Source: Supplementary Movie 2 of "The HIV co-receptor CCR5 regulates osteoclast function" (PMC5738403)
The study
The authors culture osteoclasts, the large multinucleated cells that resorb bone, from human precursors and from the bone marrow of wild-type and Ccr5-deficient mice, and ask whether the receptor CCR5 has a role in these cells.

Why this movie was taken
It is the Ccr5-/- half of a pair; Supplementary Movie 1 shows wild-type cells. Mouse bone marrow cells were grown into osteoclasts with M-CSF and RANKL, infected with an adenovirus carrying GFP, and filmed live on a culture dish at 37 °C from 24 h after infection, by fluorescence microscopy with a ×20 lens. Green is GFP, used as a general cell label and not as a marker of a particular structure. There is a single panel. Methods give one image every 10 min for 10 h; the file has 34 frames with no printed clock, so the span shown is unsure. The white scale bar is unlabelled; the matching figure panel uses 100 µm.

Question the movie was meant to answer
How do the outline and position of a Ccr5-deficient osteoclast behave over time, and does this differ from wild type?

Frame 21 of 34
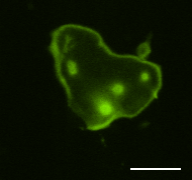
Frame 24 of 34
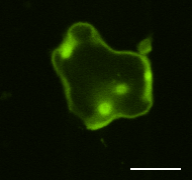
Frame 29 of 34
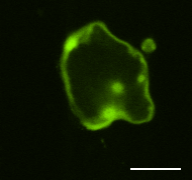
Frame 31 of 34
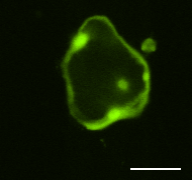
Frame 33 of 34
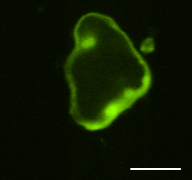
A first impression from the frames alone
Presumed nuclear areas move outward to meet a collapsing edge instead of being swept inward by it. Seen in frames: the upper cluster moves roughly 40 µm (bar taken as 100 µm) toward the corner as the internal strand and thick band form (20-24). The gained spot shifts slightly outward as its flank thickens and comes back (22-23). The inner spot moves toward the incoming lower band, first through a cytoplasmic bridge, then as a bump on the band (31-33). In all three cases the nuclear area and the edge approach each other. Passive bulldozing by a retracting edge would push nuclei inward. Inference: contractile strands or microtubules link nuclei to the site of belt failure, or cytoplasm flows toward that site and carries them. This would mean local edge failure positions nuclei, and it separates two explanations the summary left open.

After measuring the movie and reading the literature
Nuclei sometimes approach a collapsing cell edge
In one filmed bone-resorbing cell, two bright spots that are probably nuclei moved about 30-45 µm towards parts of the edge that were caving in, but across all edge retreats only about half were met this way and others left the spots still or swept them inward.

The cause is untested: the movie has one cell, soluble GFP, no DNA or cytoskeletal label and about 10 min between frames. What can be tested is whether presumed nuclei and caving edges approach each other.

Two of the reader's three cases hold. As the upper-left corner gave way, the upper spot travelled about 44 µm in four frames; on the axis to the corner it moved 40 µm outward while the edge came in 28 µm. As the lower-right lobe folded, the inner spot moved about 32 µm while the edge came in about 37 µm. The large steps, 12.7 to 20.5 µm, exceed anything in the quiet period, and there is no drift or repeated frame. An edge pushing a nucleus cannot move it against the edge, so simple bulldozing is excluded for these two. The third case fails: the gained spot's 7.9 µm shift happens while it merges with a bright band, and it is then carried inward.

It is not a rule. Choosing windows only by edge retreat, spots moved towards the edge in 9 of 21, 7 of 13 or 6 of 11 windows of 2, 3 or 4 frames. Time-shifted controls gave 20 to 24%, with rank p 0.03, 0.10 and 0.03. Roughly half were still or away. In frames 28 to 34 the upper spot was swept inward, and some windows were left out because the edge passed over its old position. Spots share collapses, so real independent events number two to four. An area-based test was positive only at some settings and weakened before contact.

Timing favours coupling through a bridge. The corner collapsed first; GFP in the gap rose from background to more than twice that before the largest step. In the second case the gap was dark in frame 31 and filled in frame 32, with the 17.5 µm step. The likely account is that thick cytoplasm joins rim to nucleus, and they are then drawn together and move as one. Contraction and flow look alike here, so the reader's two explanations are not separated, and edge failure as a means of positioning nuclei is not shown.

The wild-type movie showed it in 0 of 2 slow retreats, without a comparable collapse, so nothing can be said about CCR5. The paper uses this cell only for edge measurements. Osteoclast nuclei travelling with bridged compartments are known, as is nuclear coupling to tension and cables elsewhere. What remains is two unreplicated events of a known kind.

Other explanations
1) Bulk cytoplasmic flow alone carrying the nucleus. For: band and spot brighten together; soluble GFP cannot separate flow from pull. Against: a discrete strand reaches the upper spot in frames 21-22 before its largest step. About 0.25.

2) Microtubule or motor pulling without the bridge. For: known in glioma cells. Against: little reliable edgeward movement before contact. About 0.05.

3) Bulldozing by the edge. Excluded for the main steps of cases 1 and 3, 2 of 2, which run against the edge. Sweeping or carriage by the band fits the upper spot in 28-34 and the gained spot in 24-26, so it does occur in this cell.

4) Image effect: centroid drawn to a merging band, or a mound of cytoplasm. Enough for case 2. It does not easily give the 44 and 32 µm moves, since the spots leave their old places and reappear as peaks in the band. About 0.1 for cases 1 and 3.

5) Chance meeting of wandering spot and edge. Steps of 12.7-20.5 µm exceed the quiet maximum of 10.4 µm and shifted controls rarely match, but only two to four independent collapses exist. About 0.05.

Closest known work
Nearest opened: PMC3349023 (passages), live mouse osteoclasts that split into nucleus-containing compartments joined by thin cytoplasmic bridges. Same: nuclei travelling with compartments and bridges. Left as new: nucleus-to-edge convergence at a local collapse, 2 events in one cell.
PMC3972233 (opened passages): nuclei oscillate in patterned glioma cells; coupling to cell movement depends on tension, with a dynein-microtubule model. Differs: mononuclear, no local edge collapse.
PMC8043254 (opened passages): actin flow and cables move fibroblast nuclei away from the leading edge. Same: cable coupling. Differs: opposite direction, one nucleus.
PMC6775453 (opened passages): passive and active nuclear movement in oomycete hyphae; same choice of explanations, different organism.
PMC5550915 (opened passages): actin flow and myosin bundles at osteoclast fusion sites; no nuclear tracking in passages returned.
PMC7554939 (opened passages): review of osteoclast fusion; no nuclear convergence in passages returned.
PMC7295813 (not opened, abstract only): opposed actomyosin forces position nucleus-like clusters in droplets.
Ten searches found no report of this in osteoclasts; they cover open papers' titles and abstracts only.

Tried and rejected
Area-loss test: depends on radius and cut-off, weak without contact frames. Nearest-edge decomposition: mixed outward and inward steps, because the nearest edge is often not the collapsing one. First bout scan failed on missing values; the second counted a sweep as convergence and was replaced by; a check gave no output. Drift, repeated frames and saturation rejected as causes. Wild type: no convergence, but no matching event. Movies 5 and 6 cannot test it.

